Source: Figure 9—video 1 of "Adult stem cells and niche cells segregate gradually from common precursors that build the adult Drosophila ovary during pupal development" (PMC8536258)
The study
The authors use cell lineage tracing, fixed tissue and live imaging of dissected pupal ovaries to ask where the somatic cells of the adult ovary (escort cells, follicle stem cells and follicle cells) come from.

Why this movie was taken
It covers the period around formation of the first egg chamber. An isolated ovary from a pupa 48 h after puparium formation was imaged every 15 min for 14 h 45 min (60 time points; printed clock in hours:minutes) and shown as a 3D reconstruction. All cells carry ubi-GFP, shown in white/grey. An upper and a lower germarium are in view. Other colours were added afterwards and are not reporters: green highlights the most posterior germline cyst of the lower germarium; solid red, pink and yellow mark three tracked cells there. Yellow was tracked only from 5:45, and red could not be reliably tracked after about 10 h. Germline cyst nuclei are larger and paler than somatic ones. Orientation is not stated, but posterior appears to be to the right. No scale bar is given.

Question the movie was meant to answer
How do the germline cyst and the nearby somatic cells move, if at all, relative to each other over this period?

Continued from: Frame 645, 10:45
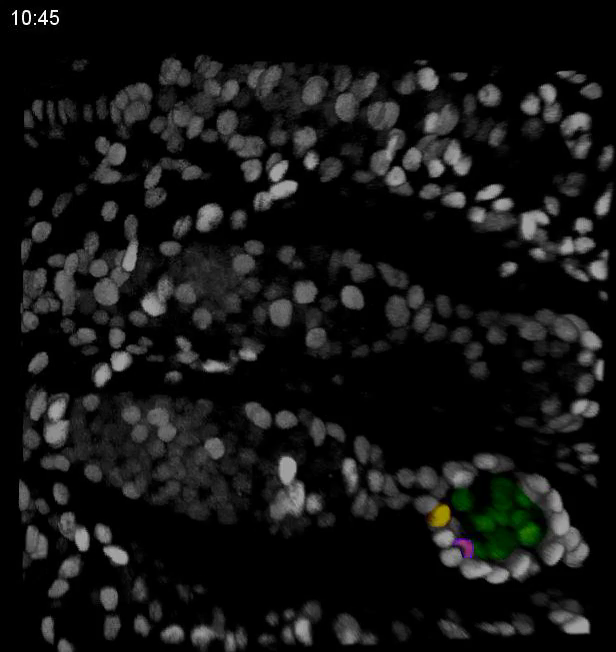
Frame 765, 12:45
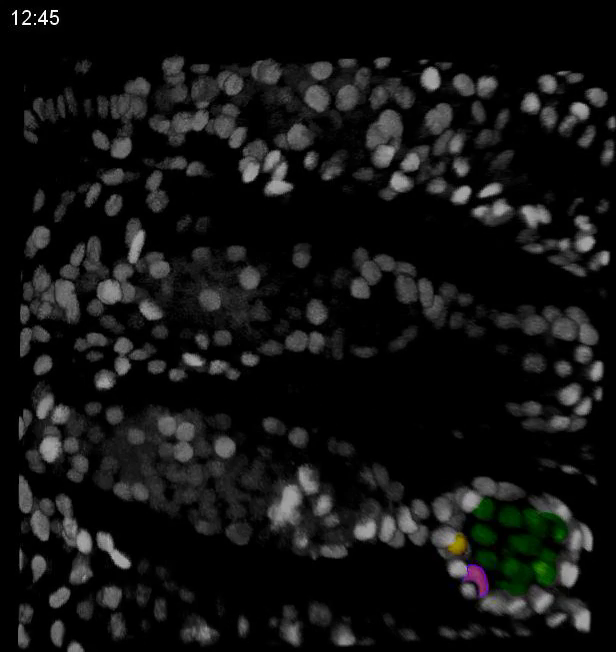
The newly framed chamber is now moving as one body, and the sliding along the tracked flank has paused. A germline nucleus recognisable throughout, the pink cell and the yellow cell all shifted gradually by similar amounts, mostly sideways, away from the upper germarium, and slightly posteriorly. The lower germarium moved much less sideways, so the chamber is probably swinging on its narrow somatic bridge, though tilt could contribute. Cells bound into a shared epithelial cover would behave this way.

The posterior somatic cap has thinned towards a single layer, consistent with former stalk cells still spreading over the germline. Its outermost cells lie near the posterior limit of the field, however, so cells may also have passed out of view. Pink stays beside the cyst's anterior part. Yellow still borders the cyst's anterior face, but another somatic nucleus now partly covers it and bridge cells lie farther anterior. That modestly favours yellow being kept as an anterior follicle cell, without settling its fate.

In the upper germarium, somatic nuclei now arch around a dim region anterior to its stalk, perhaps framing another cyst, although viewing depth also changed.

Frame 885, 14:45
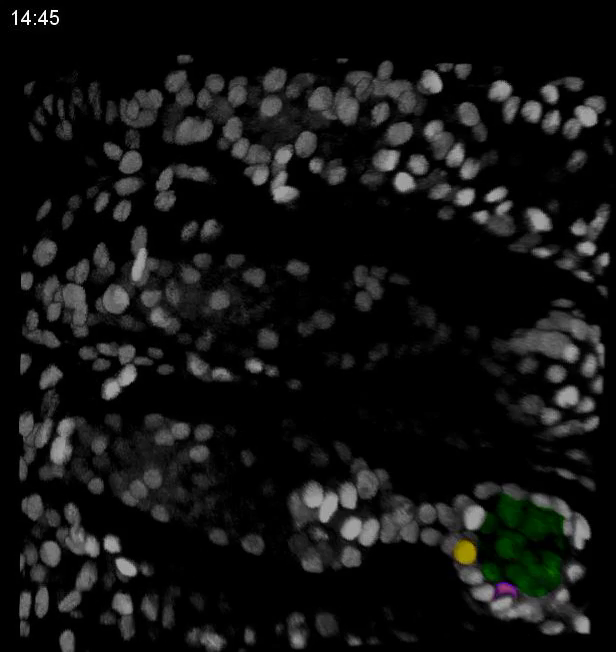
The first egg chamber now has a nearly complete somatic cover, and its cells are still adjusting within it. The chamber swung further sideways until about 13:45, then partly back. Pink moved posteriorly along the flank by about one somatic nucleus, mostly between 13:15 and 14:00, while yellow and the cyst shifted much less. Prospective follicle cells are therefore probably still rearranging, so "moving as one body" at 12:45 was too rigid, though partial covering of pink exaggerates such shifts.

Yellow, uncovered since 13:15, lies on the cyst's anterior face where the bridge joins, leaving its fate open. The bridge's rounded nuclei form a strand one to two cells wide, possibly a nascent stalk or a store of follicle cell precursors for the next chamber.

Overall, the cyst advanced into somatic cells that began behind it: pink started at its posterior edge and ends beside its anterior half, while the visible stalk gave way to a thin cap at the edge of the field. This favours former posterior cells becoming follicle cells, although the movement was intermittent and other neighbours partly travelled with the cyst.

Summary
In each germarium, germline cysts develop among somatic cells. To become an egg chamber, the most posterior cyst must acquire an enclosing layer of follicle cells. At 00:00 this cyst sat where the lower germarium narrows, closed off posteriorly by somatic cells that tapered into a stalk. One stalk cell probably divided between 00:15 and 00:45. Until about 05:45, cyst and adjoining somatic cells moved posteriorly mostly together, and apparent slides between them did not persist or depended on which nuclei were marked as germline.

From about 06:15 to 08:00 the cyst advanced past the pink cell while stalk nuclei crowded behind it. A somatic cell anterior to the cyst probably divided between 07:45 and 08:15. Movement then alternated between shared travel (to 09:15) and renewed sliding (to 10:45). By 10:45, somatic nuclei lined both flanks and former stalk cells probably formed a shallow cap. The chamber later swung, mostly as a body, and its cap thinned. At 14:45 a nearly complete cover surrounded the cyst, joined to the germarium by a narrow bridge.

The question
The cyst moves posteriorly relative to nearby somatic cells, intermittently. Relative to the anterior germarium it travels about seven somatic nuclei; the pink cell is carried most of that way but falls about two nuclei behind. Pink starts at the cyst's posterior edge (00:00, 04:30), lies beside its anterior half by 08:00 and remains there at 14:45. The red cell goes from flank to just anterior by 08:00. Yellow, tracked later, ends at the anterior face.

The movie shows this net displacement fairly clearly for one cyst, but answers the wider question only partly. It does not show whether germline or somatic cells drive it. Changing outlines and viewing depth blur short intervals, and the stalk runs out of the field, so its apparently still end is no measure of shortening. Single-plane views of what appears to be the same ovary help: the distance from the cyst's end to one followed stalk cell falls from about five nuclei at 01:00 to under one by 12:00, when that cell lies on the chamber. Without fate markers, other posterior cells becoming follicle cells is a supported inference, and it agrees with later lineage work (PMC13291918).

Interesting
1. Somatic neighbours behaved differently: around 08:00 cells on the opposite flank kept pace with the cyst while pink lagged. Adhesion may differ between flanks, or the cyst may be rotating. Confidence is low to moderate. Tracking every nucleus in the original 3D data would separate these, followed by mosaic loss of cadherin in somatic cells.

2. Rounded somatic nuclei form a bridge one to two cells wide anterior to the chamber by 14:45. In the single-plane views, one cell that began on the cyst's posterior divided at about 08:00 and ended in this region. Other work reports that cells gathering here become follicle cells of the next chamber (PMC13291918); some could instead form a stalk. The bridge is clear, the fate of each cell is not. Photoconverting bridge cells and following their descendants, with stalk and follicle cell markers, would test this.

3. The upper germarium's tapered stalk (01:30) gives way to a rounded end with somatic nuclei around dim, probably germline ones (08:00). Entry of a cyst into its stalk may therefore be a shared mechanism of first-chamber formation. Confidence is moderate, because depth changes and the stalk lies near the field's limit. Tracking that cyst with a germline-specific label would test it, and blocking somatic myosin would show whether stalk cells actively contract or rearrange.

